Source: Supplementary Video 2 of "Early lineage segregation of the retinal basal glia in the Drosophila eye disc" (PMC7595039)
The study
The authors use lineage tracing, marker staining, live imaging and changes in FGF signalling to ask how the glial subtypes of the larval eye disc (surface, wrapping and carpet glia) are related, and where and when each arises. These glia enter the disc through the optic stalk. Each disc has two carpet glia, very large cells whose membranes spread as a sheet.

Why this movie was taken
It is live imaging of glial migration in relation to the carpet glia membrane, in a third-instar eye disc cultured ex vivo at 25 °C. Red: nuclei of all retinal basal glia (repo-nRFP). Green: carpet glia membrane (C135-GAL4 driving moesin-GFP). No other treatment is stated. Single panel; z-stacks every 5 min for about 7.5 h, clock at lower right (h:min:s). How the stacks were projected, the disc's orientation and the scale bar length are not stated for this movie.

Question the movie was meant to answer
How do the glial nuclei and the carpet glia membrane move over time, and where are they relative to each other?

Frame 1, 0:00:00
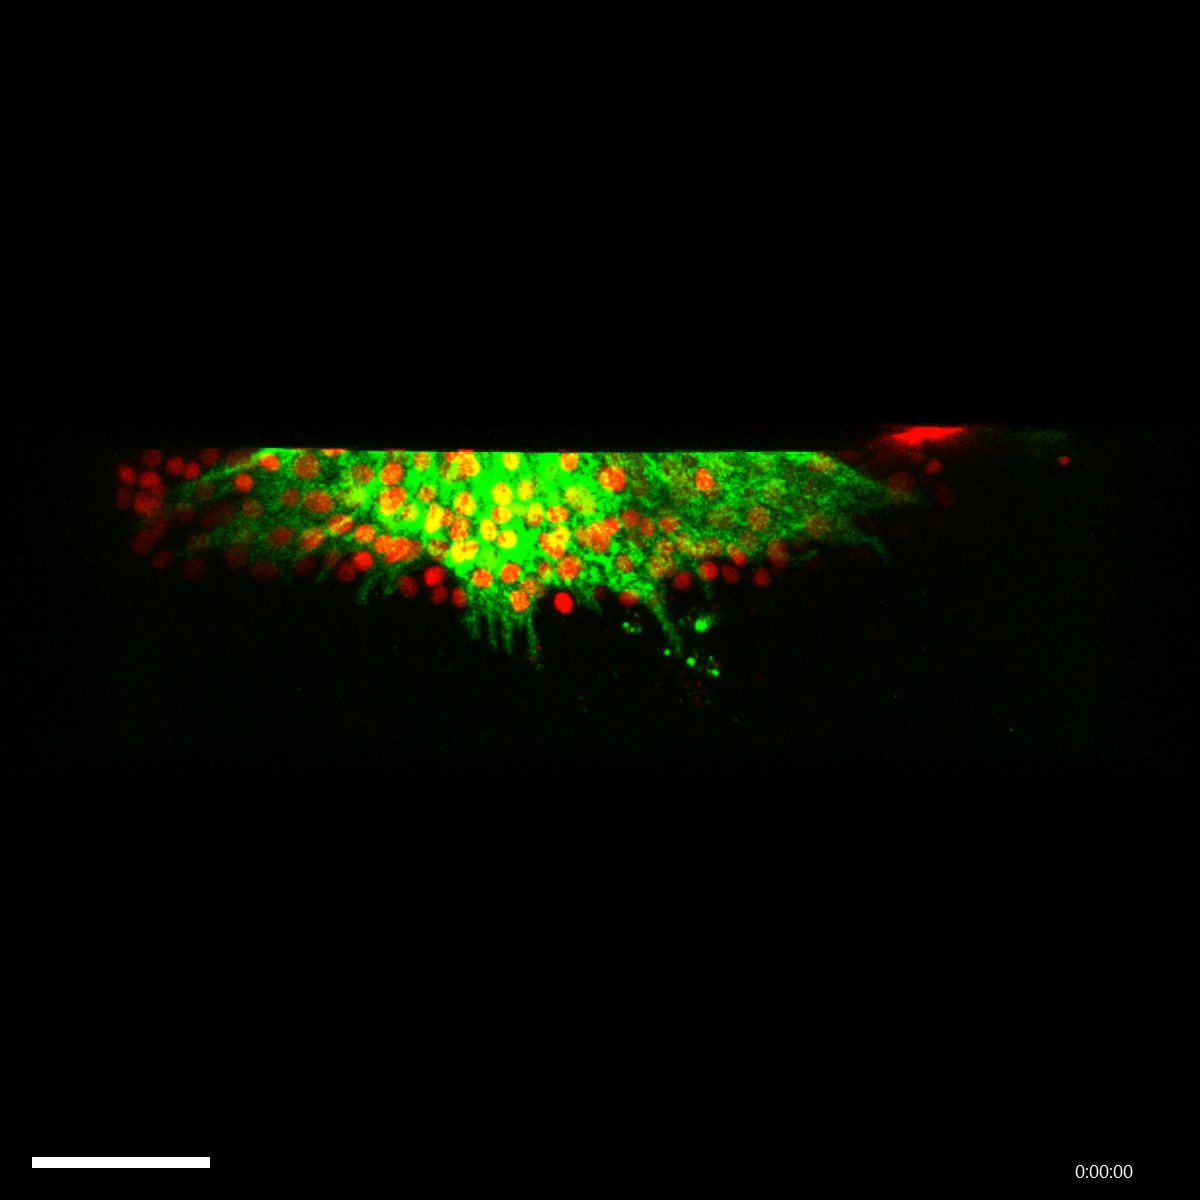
In the larval eye disc, glia born outside the disc epithelium enter through the optic stalk and spread along its basal side. In other studies, the two carpet glia form a vast thin sheet between surface glia and the wrapping glia that ensheathe photoreceptor axons; their large nuclei stay at the posterior margin while their membrane extends forward [PMC6449730]. Migrating glia normally stay behind the morphogenetic furrow. FGF signalling coordinates their proliferation and migration, with one ligand, Pyramus, made by glia and by cells ahead of the furrow, and another, Thisbe, by photoreceptors [PMC6449730]. This film asks whether nuclei and carpet membrane advance together, and which leads. Repo-nRFP marks every glial nucleus; moesin-GFP, which binds cortical F-actin, outlines cells expressing C135-GAL4.

At the start, the glia already form a broad, crowded field with a ragged front, probably facing anterior. Moesin-GFP is densest mid-field and thins toward the flanks, perhaps where the sheet is thickest or folded. Most nuclei overlap the membrane, but a loose row lies at or just beyond its main edge, and a group at one flank extends past it. Slender processes reach ahead of the foremost nuclei, suggesting an exploratory, actin-rich margin, while GFP puncta beyond them may be process tips or shed debris. The field cuts off the rear, probably the stalk side, so the carpet nuclei may lie out of view, and overlap alone cannot show which layer a nucleus occupies.

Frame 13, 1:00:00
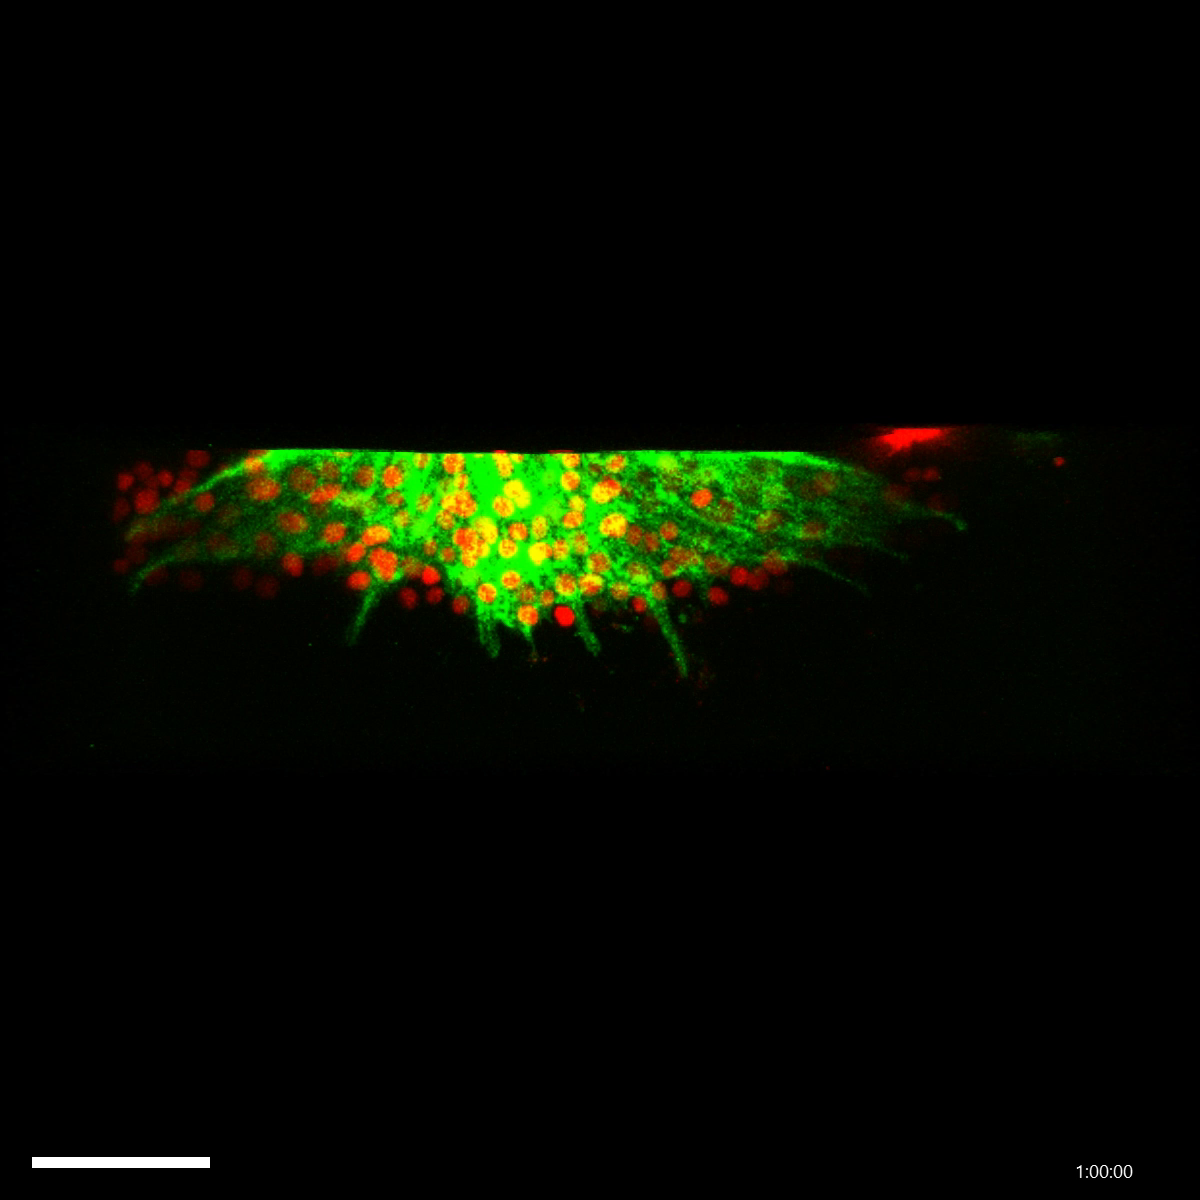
The carpet membrane is actively probing ahead while the nuclear field barely advances. One process grows out on one side of the dense centre until about 0:30 and then holds its length. Another, on the other side, grows until about 0:45 and then draws back by about two thirds of a nuclear diameter by 1:00. The longest process persists and extends by about one diameter, mostly in the first 20 minutes. The central fringe of fine processes resolves into fewer projections: the membrane between their bases advances while their tips hardly move, perhaps because lamella fills the gaps or neighbours merge. Actin assembly probably drives this growth, although moesin-GFP shows only where cortical actin lies.

At both flanks the membrane lengthens outward, in one case now reaching among nuclei that were beyond it. The foremost central nuclei creep forward by a little over half a nuclear diameter, while several neighbours stay put, so advance is uneven rather than a uniform drift of the disc.

Glia also divide within the field. Beside the dense centre, one nucleus loses its outline at 0:30 as repo-nRFP spreads through a larger rounded cell, and two small nuclei reform by 0:45, as expected when the nuclear envelope opens in mitosis. Most GFP puncta disappear, favouring transient fragments over stable process tips.

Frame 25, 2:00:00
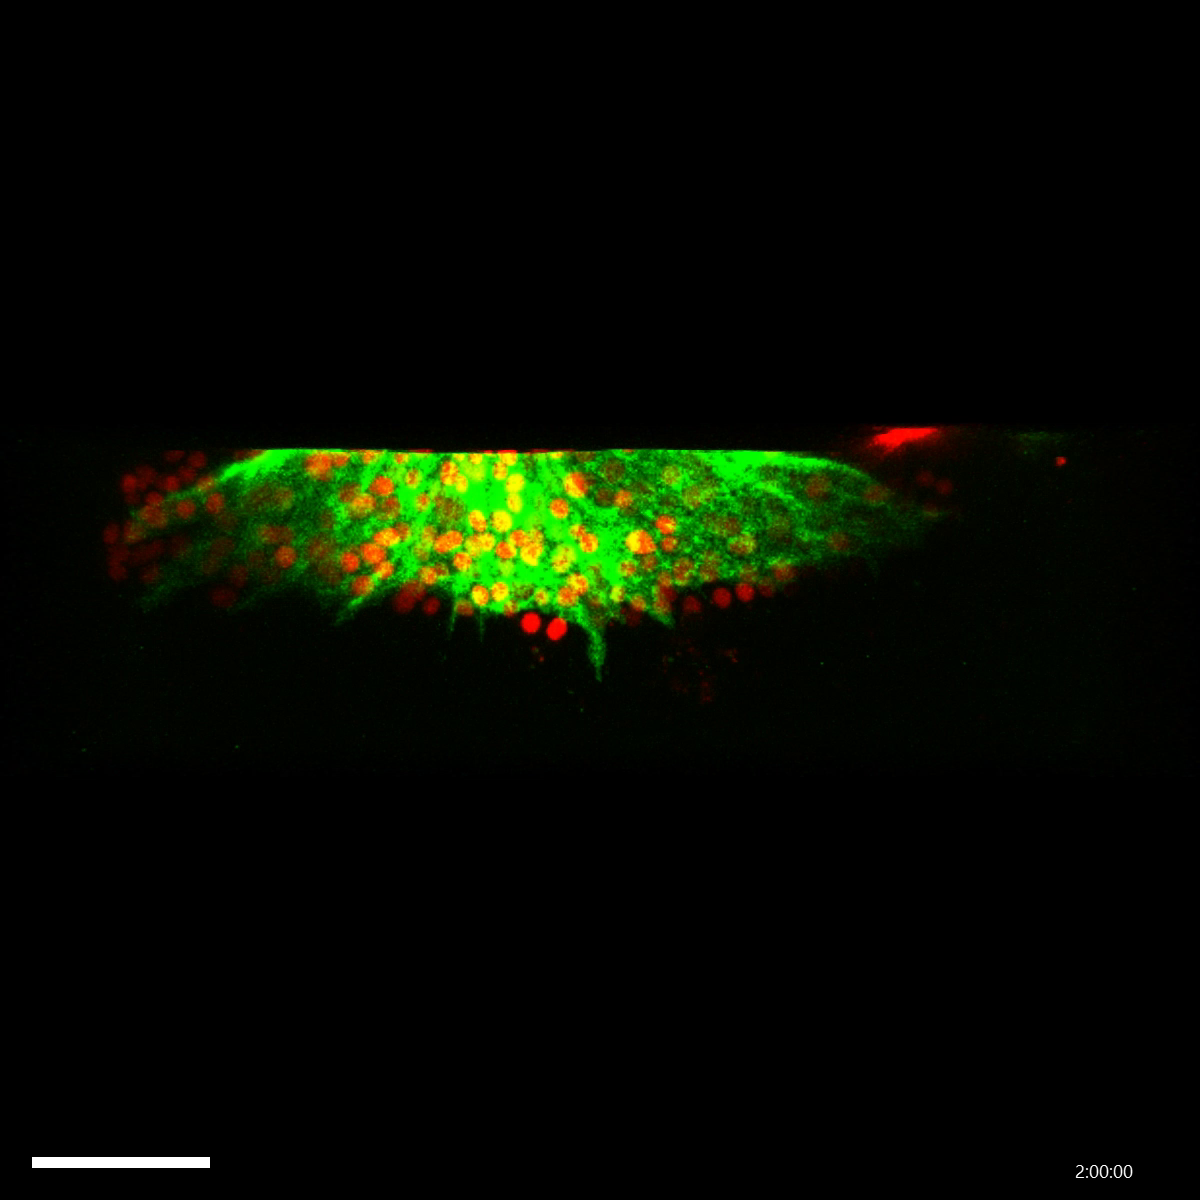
The carpet sheet now withdraws most of its long probes while the foremost nuclei edge forward, so a leading process does not commit the glia behind it to follow. The longest process shrinks to a stub over about half an hour, by more than two nuclear diameters, and no nucleus moves into the space it vacates. Neighbouring central processes and those at one flank also shorten. One central process shortens, then regrows from about the same place to become the longest, peaking near 1:50 before drawing back slightly. Such cycles probably reflect local shifts between actin assembly and retraction, perhaps with weak adhesion at the tips.

The sheet gains ground where no long probe marks the way. On one side of the dense centre, a faint, broad lamella fills the bay between processes, and the edge there advances nearly two diameters, mostly after 1:15, over nuclei that hardly move.

Two foremost nuclei advance by roughly half a diameter, mostly in the first 20 minutes, then hold. One had overlapped moesin-GFP and now sits clear of it, through its own movement, membrane withdrawal, or both. These nuclei may belong to other glia migrating beyond the carpet edge, though thin or unlabelled membrane could surround them.

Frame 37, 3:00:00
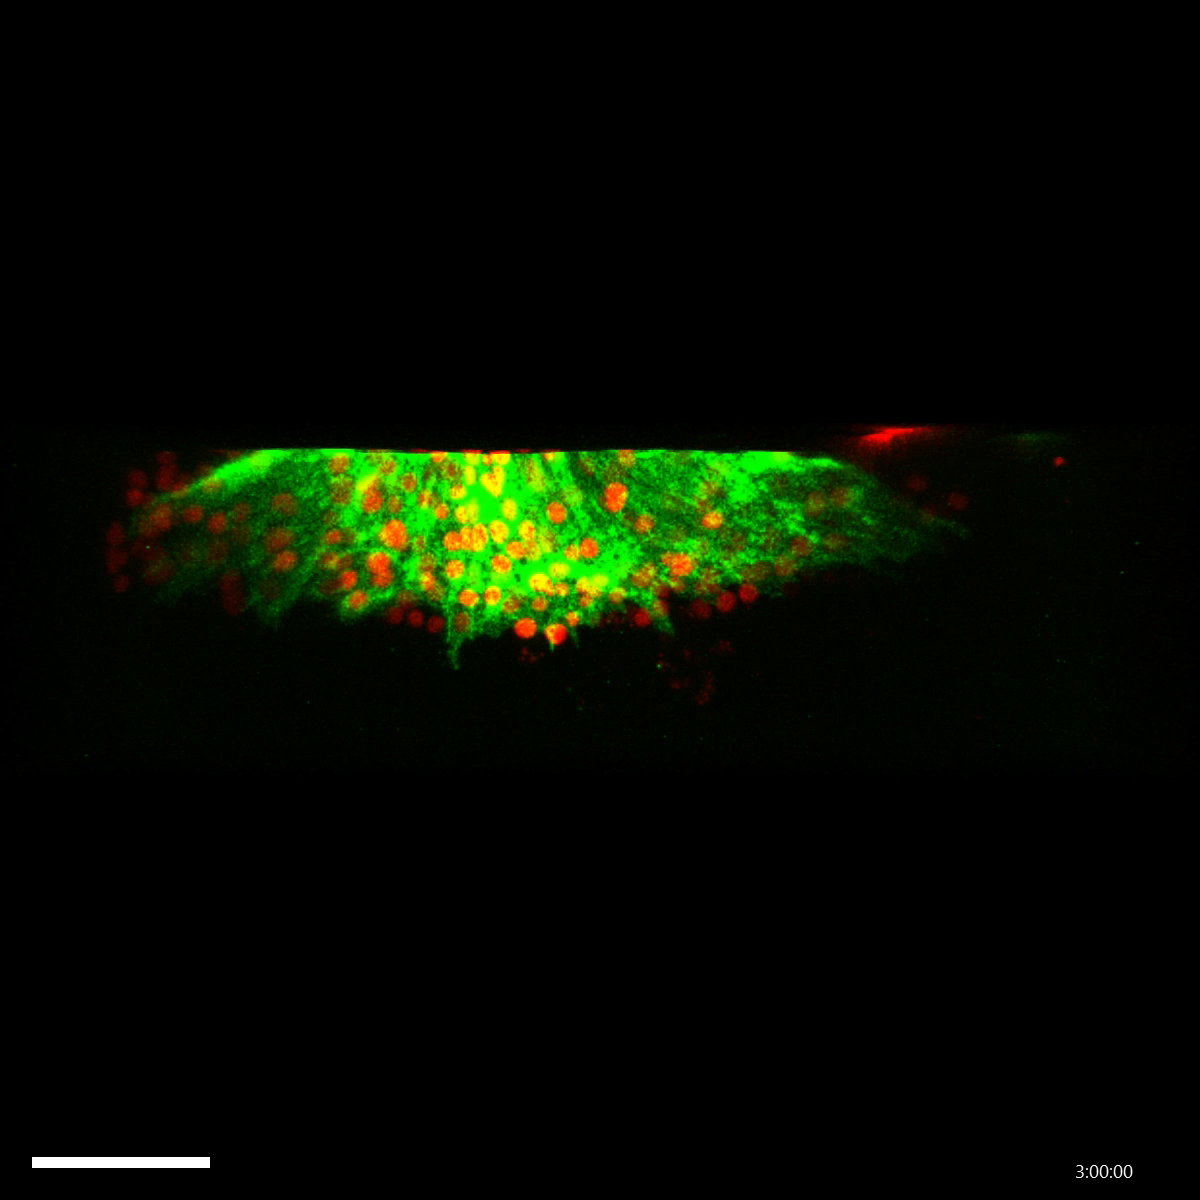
Glia now divide as well as travel, so the field is fed from within. At least four nuclei lose their outline as repo-nRFP spreads through a swollen, rounded cell for 10 to 20 minutes, and small daughter nuclei reform between about 2:15 and 2:55. Two of these divisions happen on the flank, one in the row just beyond the carpet edge and one just behind the foremost nuclei. In a similar culture, division within the disc supplied most new retinal basal glia [PMC5042436].

Some glia travel faster than the front advances. Two bright nuclei to one side of the dense centre each move about two diameters outward. One shifts sideways mainly in the first half hour and then nearly stops, while the other, a large nucleus, tracks more steadily toward the margin. Close neighbours barely move, so these cells are probably migrating individually along the carpet sheet or nearby axons.

At the front, the carpet's longest process collapses within 20 minutes. Others form elsewhere: one lengthens to about 2:30–2:40 and then shortens, and another grows from about 2:40 to become the longest. This turnover suggests local, short-lived actin protrusion.

The two foremost nuclei shift by only about a third of a diameter. From 2:50 moesin-GFP returns over one, and by 3:00 it overlaps both, so the membrane edge seems to have caught up.

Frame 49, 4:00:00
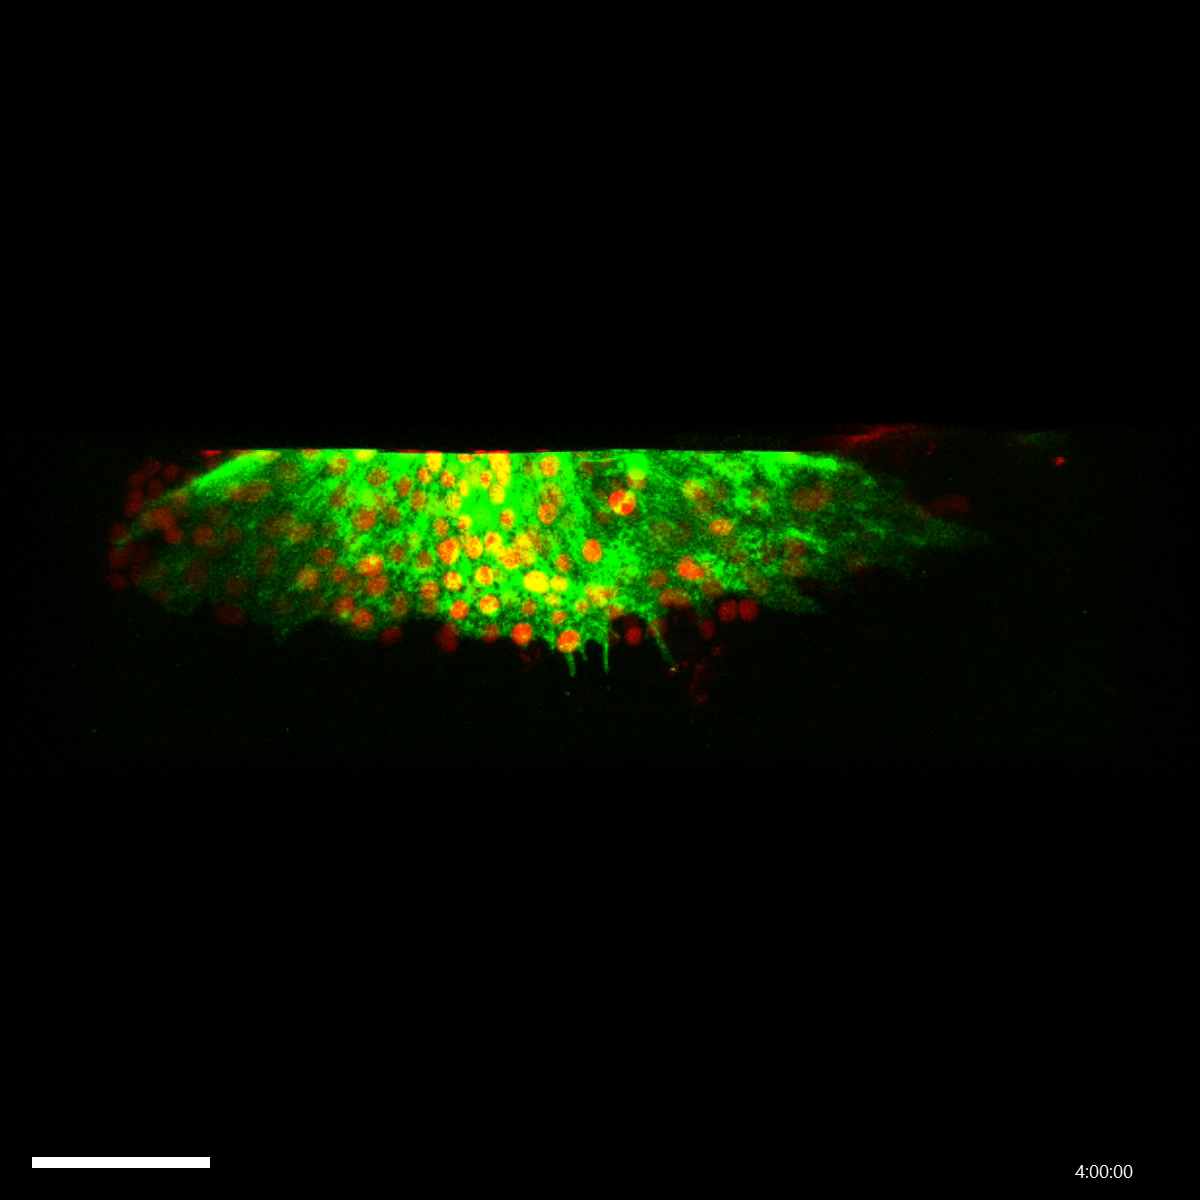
The glial margin now moves forward over a broader stretch, with nuclei and carpet edge advancing together while individual processes keep turning over. Several nuclei on either side of the central front, at or just beyond the moesin-GFP edge, advance by roughly one diameter. The two foremost and many interior nuclei shift less, so common drift explains little of this. Both flanks also extend, consistent with the whole sheet spreading. Another interior glial cell divides: its repo-nRFP disperses at 3:20 and two small nuclei reform by 3:35.

The longest process at 3:00 widens into a lamella by 3:20, then shrinks back toward the edge by 3:40, leaving little ahead of the nuclei. Beside the foremost nuclei, a broad protrusion gives way to two thin spikes by 4:00. Further along, a wedge narrows, lengthens by 3:30–3:40, then holds its reach while thinning. Its tip meets a persistent GFP punctum that lies among faint repo-nRFP fragments, more likely the remains of a dead cell than a process tip. No nucleus follows that process, suggesting probing rather than towing.

From the rear of the view, a round, strongly moesin-GFP-positive cell body comes in with thin, smooth processes unlike the ragged carpet probes. It may be another cell type that expresses C135-GAL4.

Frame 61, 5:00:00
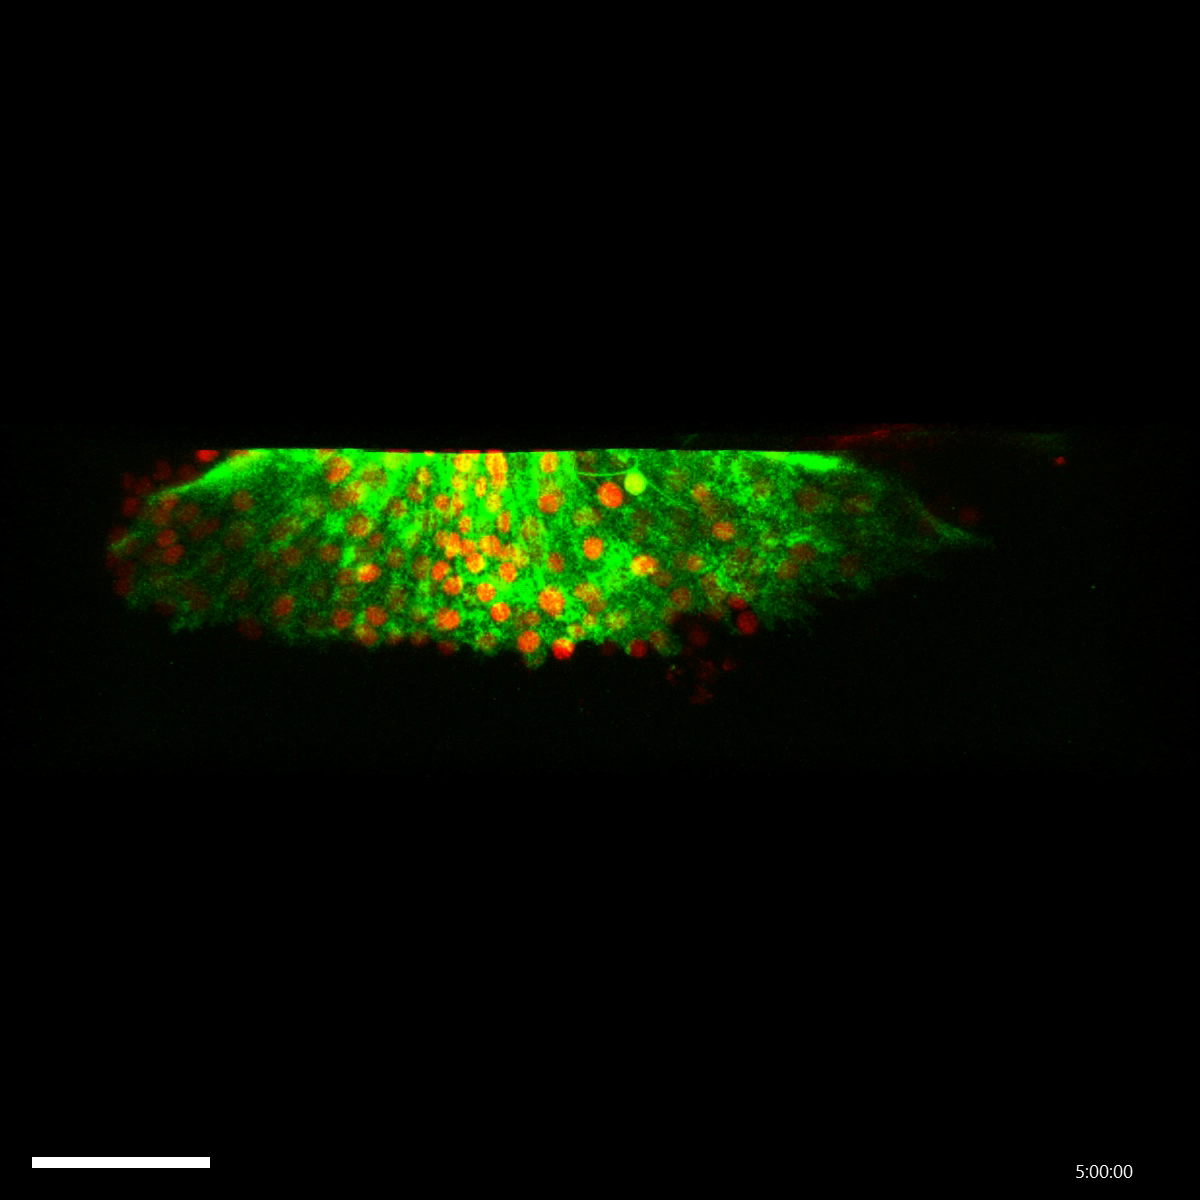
The carpet edge trades its long probes for a smoother margin, and nuclei now sit almost on it. The two spikes beside the foremost nuclei are gone by 4:20. A wedge forms next to them by 4:30, narrows to a thin process by 4:50, then withdraws by 5:00. Other short protrusions come and go within 10–20 minutes, suggesting local actin turnover without lasting adhesion. The process that reached the GFP punctum also withdraws, and the punctum stays behind among faint repo-nRFP fragments, as debris would.

The front creeps: the foremost two nuclei gain about a third of a diameter and draw closer together. A neighbour along the edge gains over half a diameter, and one behind gains nearly one, tightening the crowd.

The large bright nucleus that moved outward between 2:00 and 3:00 now doubles back. It slides two diameters sideways toward the dense centre, mostly at 4:40–4:50, erasing most of that earlier gain, and begins to turn outward again by 5:00. Neighbours stay put, so this is movement of one cell or of its nucleus alone. In similar cultures, nuclei of differentiating wrapping glia move up and down along axons [PMC5042436]; this may be such a case, though no axon or subtype marker is present.

